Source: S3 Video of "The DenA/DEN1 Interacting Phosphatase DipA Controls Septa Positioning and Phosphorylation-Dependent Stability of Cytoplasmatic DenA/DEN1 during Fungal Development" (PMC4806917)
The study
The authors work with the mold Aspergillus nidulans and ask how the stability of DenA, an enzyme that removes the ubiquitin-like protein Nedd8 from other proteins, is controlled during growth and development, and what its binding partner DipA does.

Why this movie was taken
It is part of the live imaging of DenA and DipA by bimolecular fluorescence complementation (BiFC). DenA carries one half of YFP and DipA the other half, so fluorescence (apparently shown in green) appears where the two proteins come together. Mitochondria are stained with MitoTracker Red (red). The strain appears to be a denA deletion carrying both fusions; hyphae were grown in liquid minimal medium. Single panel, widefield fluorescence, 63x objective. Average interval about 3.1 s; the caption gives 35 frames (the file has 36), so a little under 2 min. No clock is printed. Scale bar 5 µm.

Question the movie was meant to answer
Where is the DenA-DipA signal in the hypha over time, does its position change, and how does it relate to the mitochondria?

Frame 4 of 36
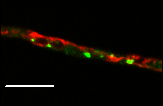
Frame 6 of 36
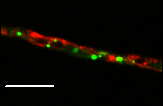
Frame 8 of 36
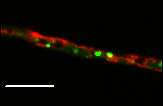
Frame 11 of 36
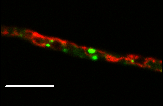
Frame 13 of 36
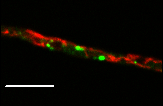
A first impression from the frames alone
A thin mitochondrial branch appears as a large DenA-DipA body passes, and its tip meets that body in several frames. Seen: no clear side branch hangs from the strand in frames 1-4. As the large body slides under this stretch in frames 5-6, an oblique thread runs from the strand to the body. Its free end touches or nearly touches the body in frames 6, 7, 9, 10 and 11. It hangs alone in frame 8, when the body has jumped ahead, and is left behind from frame 12, when the body departs. The notes treat the branch as bystander material that is pushed, and do not describe how it arises. Inference: the body, or a motor shared with it, may draw a tubule out of the mitochondrion through a reversible contact, as dynamic tubulation does in other cells. Chance is not excluded, because the tube is narrow and the branch later changes shape with no bright body touching it.

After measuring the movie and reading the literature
Existing mitochondrial thread swings as bright body passes
In one mold filament, a thin mitochondrial thread that already lay beside the main strand swings out around the time a bright DenA-DipA body goes by, but the tip is not seen to follow the body, so the movie does not show the body pulling out a new thread.

Tests against the proposed mechanism come first. In one thread of one hypha, the tip was no closer to the DenA-DipA body in frames 5-11 than when body positions were permuted within the window (4.89 against 5.01 px, p=0.44), and tip and body steps were not correlated (r=0.11, n=17). The decisive tests (z-stacks, simultaneous channels, microtubule loss) cannot be run on this movie.

What is seen: a mitochondrial thread about 0.8-1 µm long stands clear of the main strand from frame 7 and stays deployed to about frame 26. It is not green light leaking into red.

Its origin is not as first described. Fitting one or two ridges across the strand shows a second, lower ridge in 4 of 4 frames before frame 5, where the reader saw no branch. The same fit gives little at control positions with a single strand and recovers the obvious double filament of frames 28-33. Simple peak-finding is weaker in frames 1 and 3, and that this ridge is the later thread is inferred from following its free end through frames 4-7. In frame 2 its end lies about 1 µm ahead of the approaching body. From frame 3 to 7 the body advances about 1.6 µm and the end about 0.3 µm. The body overtakes an existing tubule.

Tip and body overlap in projection in frames 4-6 and nearly meet in 9, but are 0.3-0.4 µm apart in 7, 10 and 11 and 0.7 µm apart in 8. A brief tether is not excluded: over the eight steps of frames 4-12, r=0.40 and the test had low power.

The thread moves more while bodies are near, and shifts in the direction of the body in 3 of 3 passages, chosen afterwards. Against a push, it had already moved forward in frame 23, before the third body arrived, and no body-free control exists. I infer a pre-existing tubule that splays and swings; whether traffic, flow or its own motion moves it is untested.

S1 and S2 have no mitochondrial stain. The paper reports only that the bodies interact with mitochondria. Mitochondrial tubules that extend, retract and move their branch points are described in other cells, and endosome traffic is reported to enhance peroxisome motion in a fungus. This is ordinary mitochondrial remodelling; pulling by the body is not supported.

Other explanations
1. The body, or a shared motor, draws out a new tubule. For: projected overlap in frames 4-6, close in 9, tip moving forward in 4-7. Against: ridge already present in 4 of 4 frames 1-4; end lags; distance no smaller than with permuted body positions; thread stays deployed in frames 13-23 with no contact. About 5%.
2. Transient tether to a pre-existing tubule. For: the same close frames; r=0.40 in frames 4-12 with low power, so not excluded. Against: 0.3-0.7 µm gaps in frames 7, 8, 10, 11 and the nulls. About 10%.
3. Bleed-through, saturation or channel lag. Excluded as the source of the thread, <1%. Contact at 1-3 px stays uncertain, because body edges are saturated and exposures are 1 s (YFP) and 0.1 s (RFP).
4. Tubule rotating into focus. Fits the weak peaks of frames 1 and 3; also means it was not new. Included in the best explanation.
Tests that cannot be run here: z-stacks, simultaneous channels, microtubule depolymerisation, branch frequency without passing bodies.

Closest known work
Nearest: PMC10998583 (opened at passages): mammalian cells; thin tubules extend from and retract into mitochondria, and it cites earlier work (not opened) that motors or hitchhiked organelles elicit tubulation. Same: a thin side tubule near a moving object. Different: here the filament precedes the body.
PMC7478960 (opened at passages): human cells; thin tubules rapidly extend and retract, driven by KIF5B along microtubules, mainly at ER contacts.
PMC6310254 (opened at passages): Crithidia; tubules emerge, divide, fuse and branch points migrate, no passing body invoked.
PMC4895713 (opened at passages): Ustilago; endosome motility enhances peroxisome diffusive motion, flow discussed by analogy; not mitochondria.
PMC9882315 (opened; abstract): Woronin-body hitchhiking on early endosomes in A. nidulans; the passages returned were references only.
Left as new: only a possible brief contact with a DenA-DipA body, which is untested.

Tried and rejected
Bleed-through as source of the thread: rejected. Contact beyond chance: not found (p=0.44 and 0.29), though seven frames give a weak test; time shift also shows no advantage (2.7 px in register, 2.6 at -1 frame). Following at lags -1, 0, +1: not found. Automatic tip tracing used for frames 4-27 only; it locks onto other structures in frames 1, 3 and after 33. Body positions for frames 22-27 in a check were hand-seeded and one falls on another body, so the correlation was repeated on frames 4-21. Right-hand clump and loop viewed: shape changes there too, but branch frequency could not be counted.

